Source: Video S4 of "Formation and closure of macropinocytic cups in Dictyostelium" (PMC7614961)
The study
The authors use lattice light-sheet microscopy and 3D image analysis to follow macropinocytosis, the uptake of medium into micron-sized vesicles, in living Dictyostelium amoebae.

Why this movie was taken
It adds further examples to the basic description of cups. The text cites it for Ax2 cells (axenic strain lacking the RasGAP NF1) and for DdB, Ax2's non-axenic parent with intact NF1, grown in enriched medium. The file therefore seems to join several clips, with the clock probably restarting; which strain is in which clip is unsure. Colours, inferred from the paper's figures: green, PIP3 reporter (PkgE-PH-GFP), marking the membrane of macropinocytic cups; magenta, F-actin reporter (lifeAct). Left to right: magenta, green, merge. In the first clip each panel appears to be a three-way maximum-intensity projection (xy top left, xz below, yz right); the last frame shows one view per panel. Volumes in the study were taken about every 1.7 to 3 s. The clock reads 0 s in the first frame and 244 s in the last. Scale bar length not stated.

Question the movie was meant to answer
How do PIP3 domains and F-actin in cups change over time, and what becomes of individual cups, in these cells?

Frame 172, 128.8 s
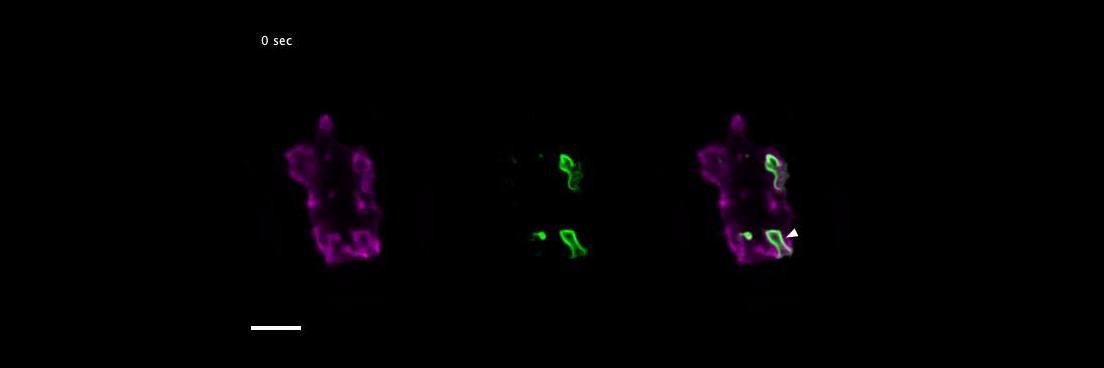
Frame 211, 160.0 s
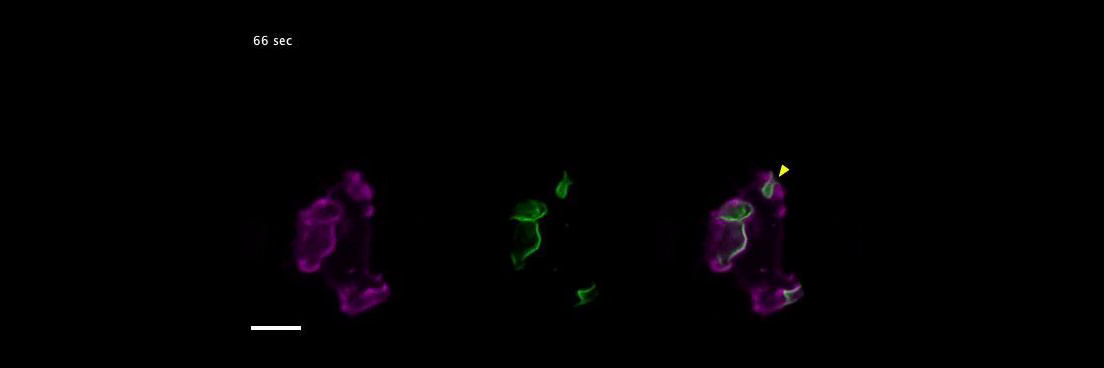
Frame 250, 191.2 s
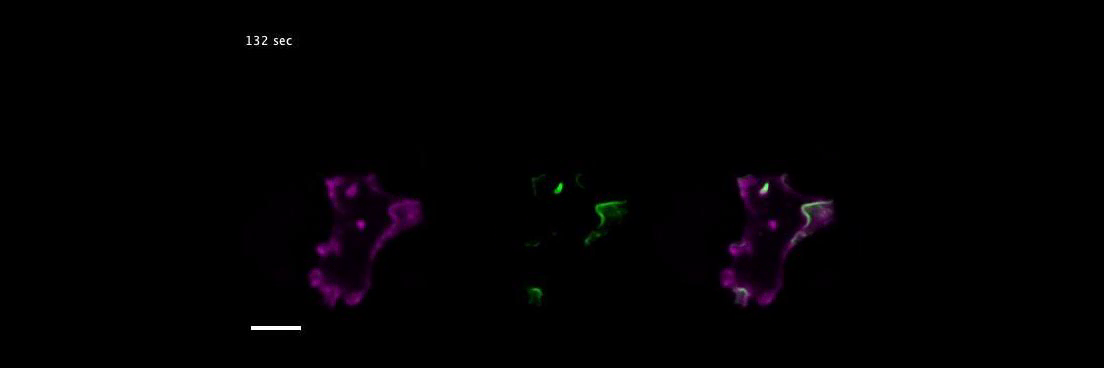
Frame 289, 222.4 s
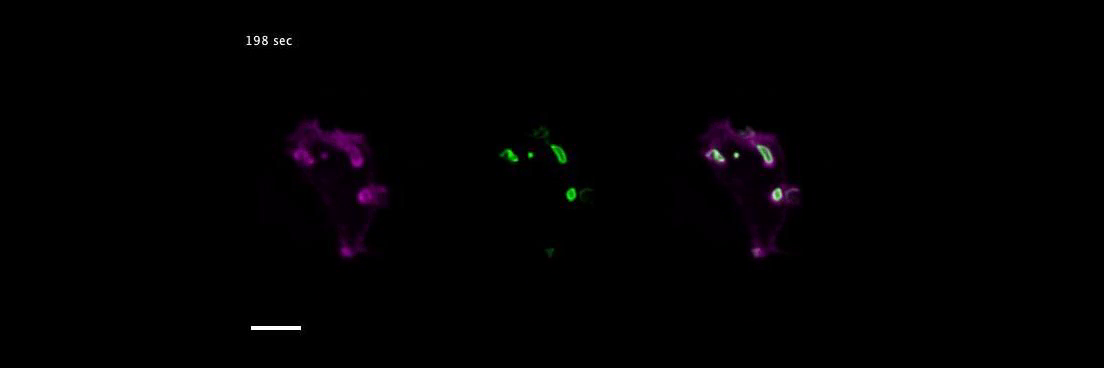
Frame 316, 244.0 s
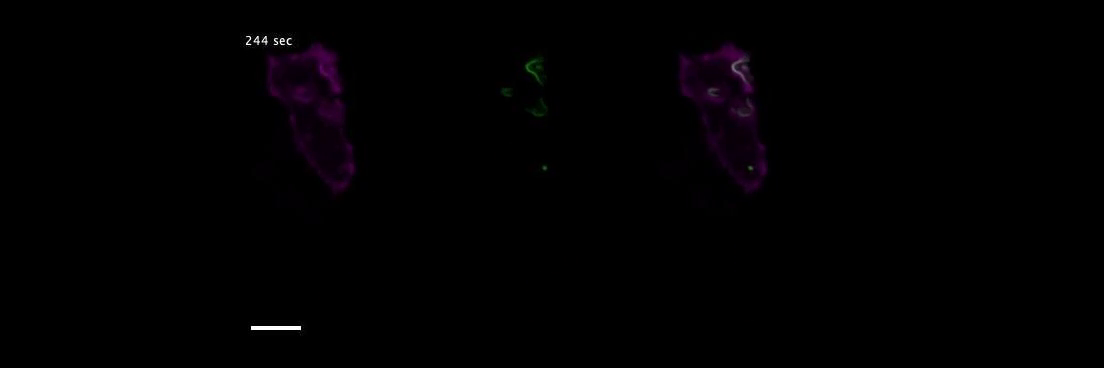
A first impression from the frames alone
Some internal macropinosomes become intensely actin-rich after losing PIP3, suggesting a second, PIP3-independent actin assembly. Seen: the oval is PIP3-lined with modest LifeAct at 81-95 s, but a very bright LifeAct patch lies at its place at 110 s. The triangle repeats this, ending as one of the brightest actin structures in the cell at 154 s with little PIP3. A PIP3-free LifeAct spot also sits deep in the cell at 132-139 s. If only cup actin remained, LifeAct would be expected to persist or fall, not stand out more strongly. Established: Arp2/3-driven actin can assemble on endosomes, including through WASH in Dictyostelium, and actin flashes occur on phagosomes in other cells. Inference: this could be an actin burst for recycling, propulsion or squeezing. Compaction of the same actin into a smaller area is the main alternative.

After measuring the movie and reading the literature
Some swallowed droplets regain actin as they deform
In feeding amoebae, 4 of 12 tracked fluid vesicles, in two cells, first lost much of their actin signal and then regained it within seconds while losing the lipid signal of uptake; most tracked vesicles did not, and the cause is untested.

The deciding test, actin integrated over each vesicle's whole volume, cannot be run: the clip gives single, probably maximum-projected, views. What follows rests on projected signal.

Dictyostelium drinks by closing actin-supported cups around a PIP3 patch. The source paper says that released macropinosomes keep an actin coat and PIP3 for a while, then lose both. The first reader proposed that some become actin-rich after PIP3 has gone.

Of 9 vesicles tracked in the one DdB cell, 2 lose actin and then regain it. The oval is the strong case. Its LifeAct halves over about 24 s, then within one or two volumes goes from 22k to 39-41k while PIP3 drops from 23k to 4k. Bright area and peak rise together, the rest of the cell dims, and the new signal at first lies within the vesicle's slightly dilated former outline. The oval shape is lost at that moment and small PIP3 rings remain. The small vesicle below does the same a few seconds later, though its region is close to the oval's.

The triangle does not support the claim as written. Its actin climbs while the cup closes and PIP3 is highest, peaks near 145 s and is falling by 154 s. It, V5, V3 and V9 have a coat that peaks late and outlasts PIP3. V6, V7 and V8 show no clear burst. So 7 of 9 fit the paper's retained and fading coat, with varied timing.

In an Ax2 cell (Video S1) I picked three candidates. A rebounds 1.6-fold, to about 30% of its starting signal; B about doubles, but an edge ruffle then enters its region; C is confounded and not counted. In Video S2 a vesicle crumples with hardly any actin, which counts against actin being needed for collapse. Video S3 shows no evident rebound.

The best reading is a second local LifeAct gain on a minority of young macropinosomes: 4 of 12 tracked, in 2 cells. That is seen. New polymerisation, its nucleator, any squeezing, and independence from PIP3 are untested. WASH is known to act in the first minutes but was not imaged. An actin patch or wave at another depth remains the main rival.

The nearest paper opened describes a transient actin peak with squeezing of new mammalian macropinosomes. What is left as new is the fall and rise in Dictyostelium. Figures 1 and S1 do not describe it; Figures 2-6 and S2-S5 were not viewed, and the main Dictyostelium WASH paper was not read.

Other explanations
1. Compaction of the same actin. Against for the oval: integrated signal nearly doubles and bright area grows. For: the triangle at 154 s and V3's late peak, where brightness stays up while the integral falls. 10% for the oval; main contributor in the late triangle.
2. Cortical or ventral actin patch, ruffle or wave at another depth, projected over the vesicle. For: many patches appear together in Vid S1 frames 11-14, and ruffles lie near B and C; the oval patch drifts partly outside the old outline by frame 237. Against: at 235 it fills that outline; triangle and V5 actin forms rings around PIP3. 15% for the oval, 30% for S1 A, 35% for S1 B, 50% for S1 C.
3. Retention and slow fading of the cup coat, as the source paper says. Fits V6, V7, V8 and, with a late peak, the triangle, V5, V3, V9: 7 of 9 DdB vesicles. Does not fit the fall then rise in the oval and lower vesicle.
4. Focus shift or display scaling. Against: PIP3 falls as LifeAct rises and the rest of the cell dims. Under 5%.
5. LifeAct binding or accessibility changes without new actin. Cannot be tested here; about 5%.

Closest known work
Nearest opened: PMC8590015, mammalian cells: a transient LifeAct peak on newly formed macropinosomes with Phafin2, followed by uncoating and squeezing; without Phafin2, coated vesicles collapse. Same: transient actin peak on closed, deforming macropinosomes. Left as new: the rise comes after a first fall, in Dictyostelium, timed against PIP3, in 4 of 12 vesicles only.
PMC6304743 (opened by passages), review: WASH and retromer act in a burst in the first 2-3 min on Dictyostelium macropinosomes, which shrink by losing water and membrane; a second WASH phase comes about 45 min later. No actin kinetics against PIP3. It cites Buckley et al. 2016 (PMC5056073), not opened; this could already contain the finding.
PMC7614961 (source, by passages): coat retained, then lost.
PMC5450189 and PMC8355319: found, not opened; WASH actin on late lysosomes, and sealing by lattice light-sheet.

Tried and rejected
For the oval, tested and rejected: display gain, saturation, repeated frames, ROI-size effects, compaction alone. Rejected as stated: the triangle as actin rising after PIP3 loss. Not counted: Vid S1 vesicle C. Negative: V6, V7, V8; Vid S2 and S3 by eye. Could not be run: volume integration, depth check, any nucleator or mutant test. Literature searches on actin flashes, comet tails, WASH and dynamin/Abp1 found no direct report, but match titles and abstracts only.

